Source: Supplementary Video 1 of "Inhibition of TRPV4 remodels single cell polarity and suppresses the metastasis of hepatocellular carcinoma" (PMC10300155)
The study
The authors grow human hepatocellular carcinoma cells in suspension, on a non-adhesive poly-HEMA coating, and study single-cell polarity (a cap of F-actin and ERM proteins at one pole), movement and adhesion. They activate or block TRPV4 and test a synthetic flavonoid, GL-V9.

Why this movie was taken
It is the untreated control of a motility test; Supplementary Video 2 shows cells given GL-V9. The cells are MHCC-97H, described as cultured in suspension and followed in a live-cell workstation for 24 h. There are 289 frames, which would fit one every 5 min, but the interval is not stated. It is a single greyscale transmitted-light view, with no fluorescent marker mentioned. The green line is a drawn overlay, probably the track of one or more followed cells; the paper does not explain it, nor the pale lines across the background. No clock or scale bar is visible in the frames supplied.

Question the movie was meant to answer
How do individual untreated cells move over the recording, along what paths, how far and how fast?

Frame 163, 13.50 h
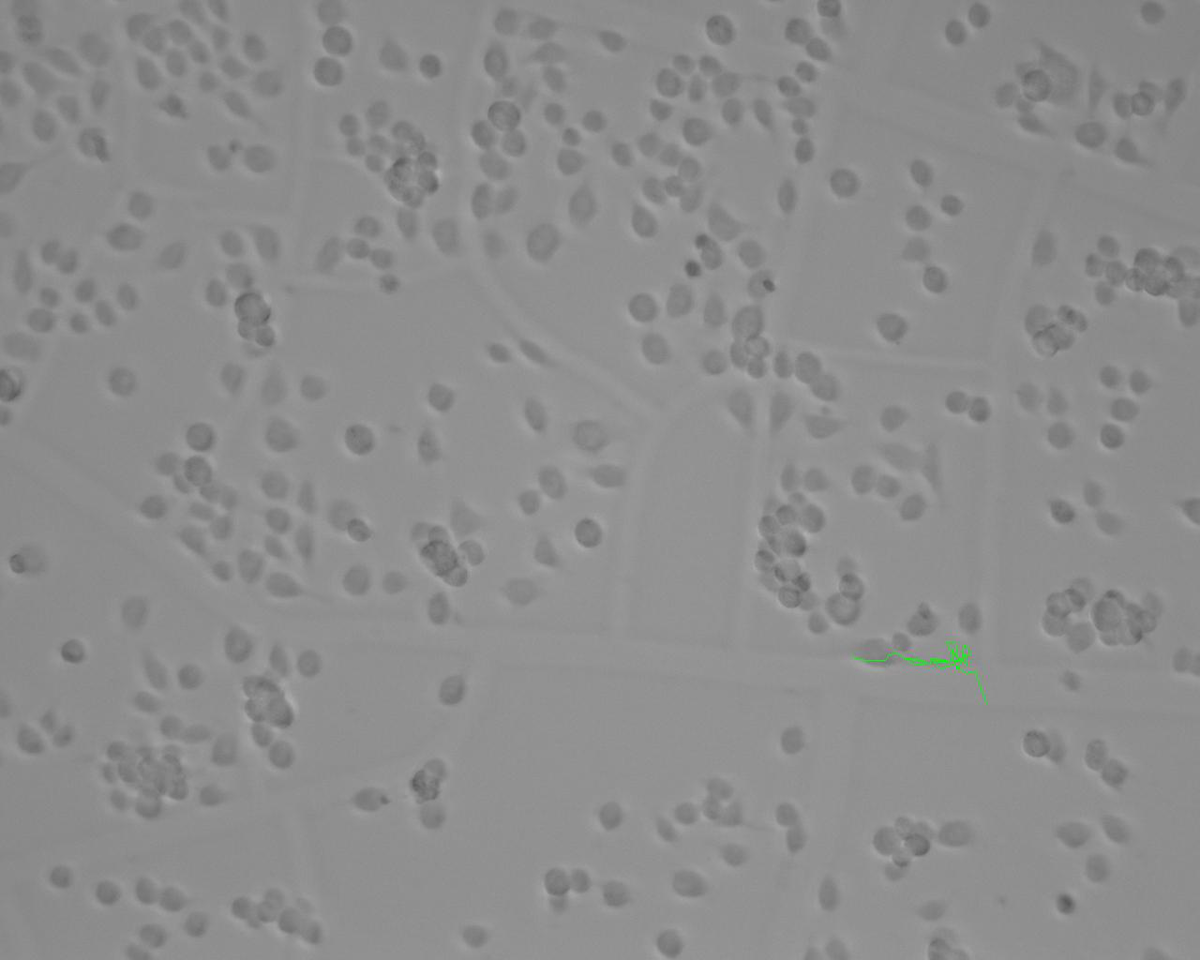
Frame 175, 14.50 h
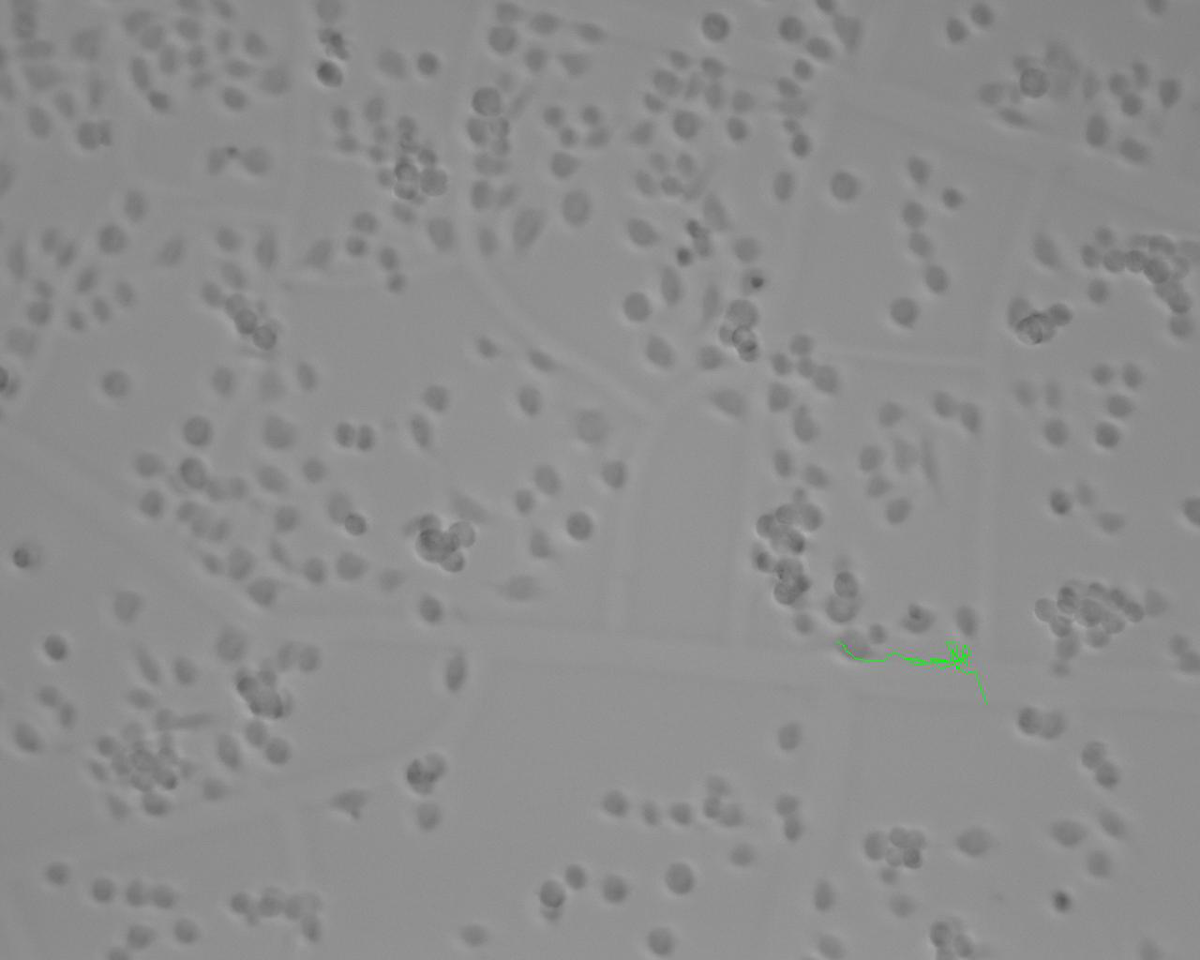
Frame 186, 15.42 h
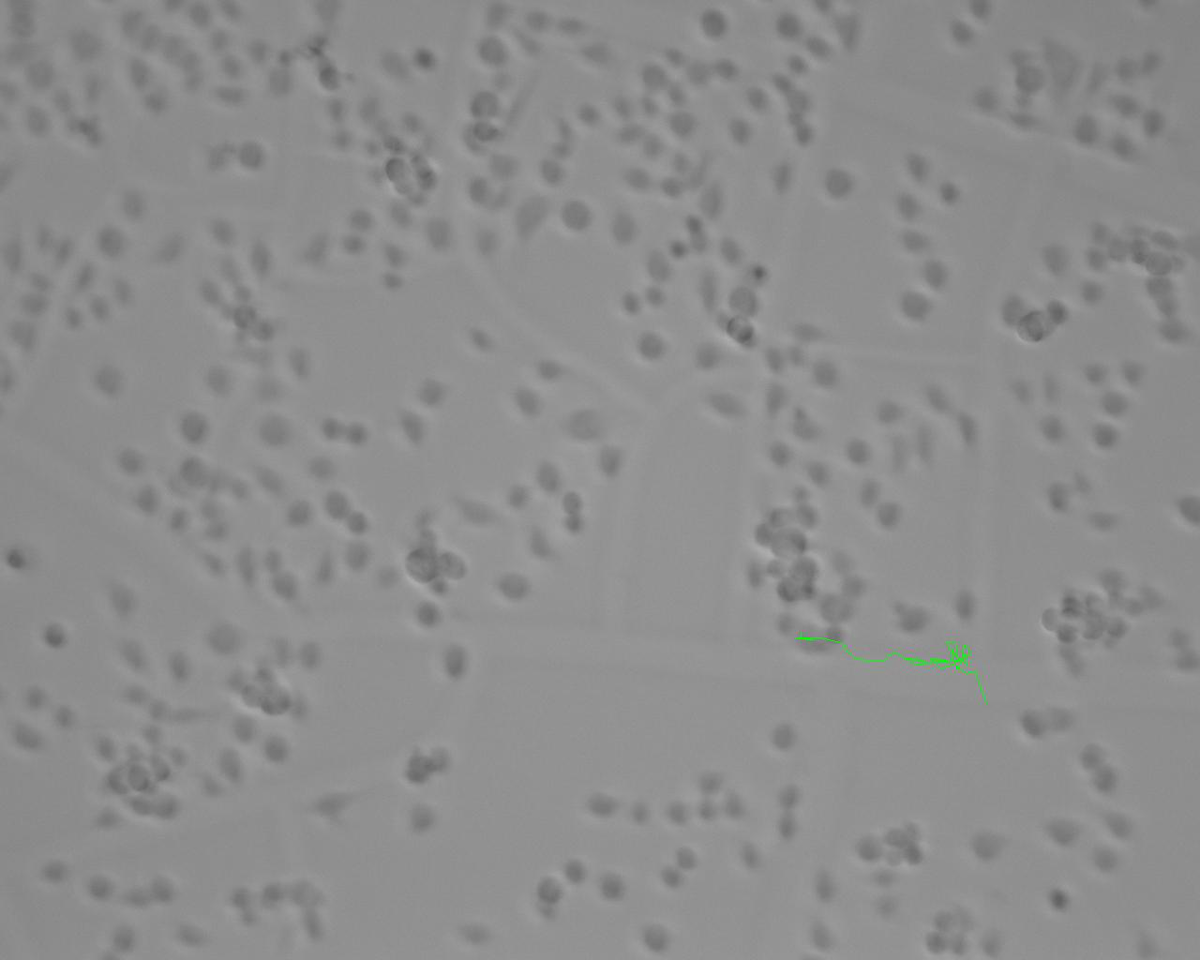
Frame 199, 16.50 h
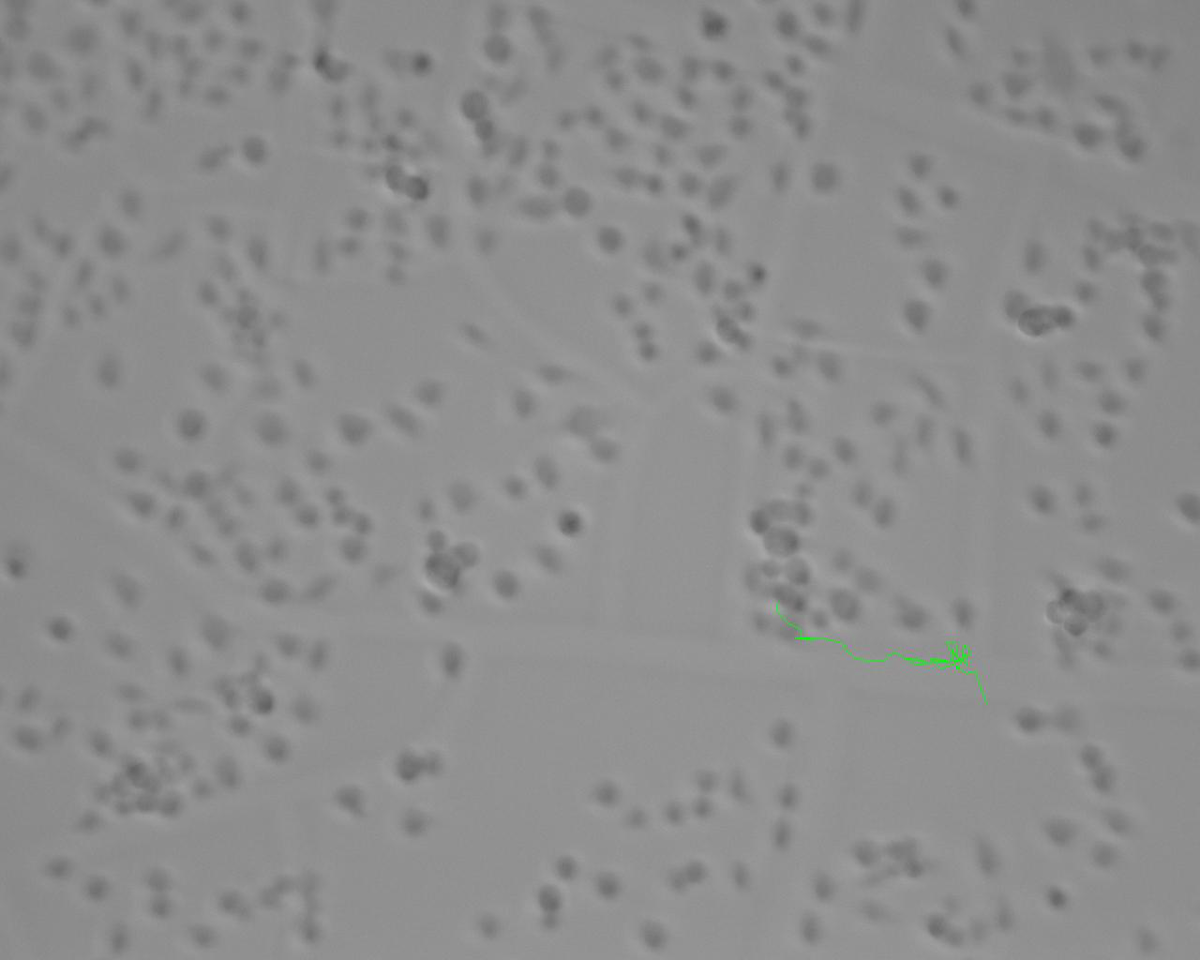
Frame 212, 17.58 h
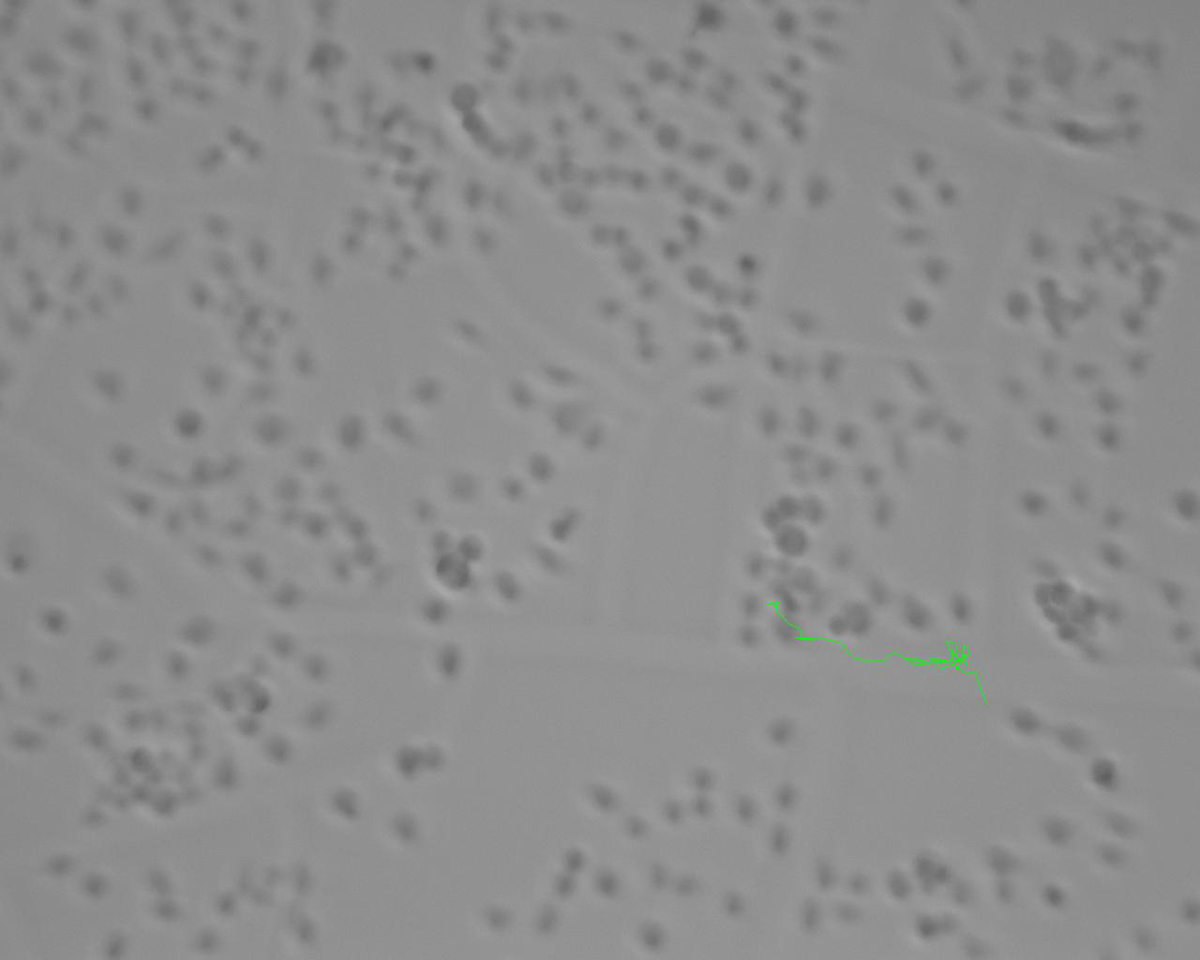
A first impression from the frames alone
Daughter pair re-merges into one large cell well after furrowing. Seen: a round cell pinches at 14.42 h, is two touching cells at 14.50 h, loses its notch near 15.75 h and is one large rounded cell by 16.50 h, without the darkening that stacking gave elsewhere. Known: human hepatocytes can become binucleate by late furrow regression. Inference: weak traction may leave daughters unable to pull apart and finish abscission, so loss of matrix could create binucleate tumour cells. Blur grows in this interval and it is one clear case.

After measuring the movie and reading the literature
Two newborn cancer cells merge back into one
In one of nine cell divisions that could be followed, a liver cancer cell pinched into two and about 75 minutes later became a single large cell again, staying single for the remaining eight hours of the film.

What cannot be tested comes first: there is no nuclear or membrane label and no adhesive-surface control, so neither binucleation nor any effect of lost anchorage can be shown from these movies.

What is seen is one event. An isolated round MHCC-97H cell elongated at frame 173, pinched at 174 and was two lobes from 175. The lobes stayed together until 189 and were one bar at 190, 75 min later at the stated 5-min interval. By about frame 202 the body was nearly round, 34 by 31 px.

The gap between the lobes was deepest at frame 177 (0.26), filled to 0.68 by 189, then jumped to 0.92. Area was about 710 px in the mother, 810-910 in the pair and 810-870 afterwards, with no darkening, so loss of a daughter or stacking fits poorly. The neck numbers alone are not safe: in blur, pairs 185, 225 and 271 also looked merged but proved to be two lobes, and the global sharpness index does not track the visible blur well. The deciding evidence is persistence. The body moved and changed shape as a unit, never re-split, and after refocus at frame 278 showed one large outline without an internal boundary.

Late furrow regression is the best reading (about 80%). Fusion of completed sisters cannot be excluded.

Among nine isolated divisions whose outcome could be read, one re-merged and eight remained or ended as two bodies, several of them read in blur; three more were undecided. One of the undecided pairs lost its notch on one side in the last six sharp frames, about 70-100 min after furrowing, but tight adhesion could look the same. In the GL-V9 movie none of two divisions was shown to re-merge, after a poor search. No rate is claimed.

The traction idea is not supported. The dish is called anti-adherent, yet many cells spread and crawl and one sister pair pulled far apart.

The source paper, in the text searched and in Fig. 5G, uses the movie only for tracks and speed. The nearest opened paper shows late regression producing binucleate human hepatocytes in organoids, in 5-8% of M phases; furrow regression after detachment and re-attachment is described in fibroblasts, where traction usually ruptures the bridge. What remains new is a single unlabelled example in this cell line, useful as a prompt to score division outcomes with labels on both surfaces.

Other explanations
1. Overlap or stacking seen through blur, about 10%. For: pairs 185, 225 and 271 show that blur or overlap can mimic merging. Against: area not reduced, no darkening, no later split, single outline at 278-289.
2. Fusion of sisters after completed abscission, about 6%. Cannot be distinguished without labels; regression is simpler for sisters still touching.
3. Tight adhesion or compaction with a hidden boundary, about 4%. Against: no boundary in the sharp frames and single-cell shape changes. For the unfinished pair 271 this rival is as good as regression.
4. Loss of one daughter, below 1%: area is not halved and nothing is seen leaving.
5. Splice or repeated frame: frame differences are smooth over 166-205.

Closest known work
Nearest opened: PMC11090133 (passages): human fetal hepatocyte organoids, 5-8% of M phases end binucleate after normal furrowing and late regression. Same: human hepatic lineage, late regression, 5-min imaging. Differs: non-tumour organoids, labelled nuclei, membrane and tubulin.
PMC6702736 (passages opened): detached and re-attached human fibroblasts; most divide by cytofission, some become binucleate by furrow regression. Differs: fibroblasts, labelled, controlled.
PMC5823655 (passages opened): in re-adhering fibroblasts traction ruptures the bridge, late regression is mostly prevented, and regressed cells migrate as single units.
Not opened, search abstracts only: PMC3741384 and PMC5735089, PMC5058720.
What is left as new: one unlabelled example in MHCC-97H cells on an anti-adherent dish; no new mechanism, rate or effect of adhesion.

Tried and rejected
- Centre-brightening detector: 4099 candidates, case ranked 652nd (counting from zero); not used for counting.
- One-disc to two-disc detector: case ranked 7th of 601; hits scored by eye, not a census.
- Pair 185 looked like a second regression; it separated by about frame 216-218.
- Pair 225 looked like a bar in blur and then showed two lobes again.
- Pair 129 kept its notch for at least 3 h, neck ratio about 0.5-0.65 once past the first hour.
- Pair 271 lost its notch on one side but the film ends; not counted.
- GL-V9 pair at 350-400: too low in contrast to call.
- Neck ratio and global sharpness are both unreliable in blur.
- Not possible with the data: nuclear count, membrane continuity, adhesive control. The call budget was spent, so no systematic blind census of divisions was made.

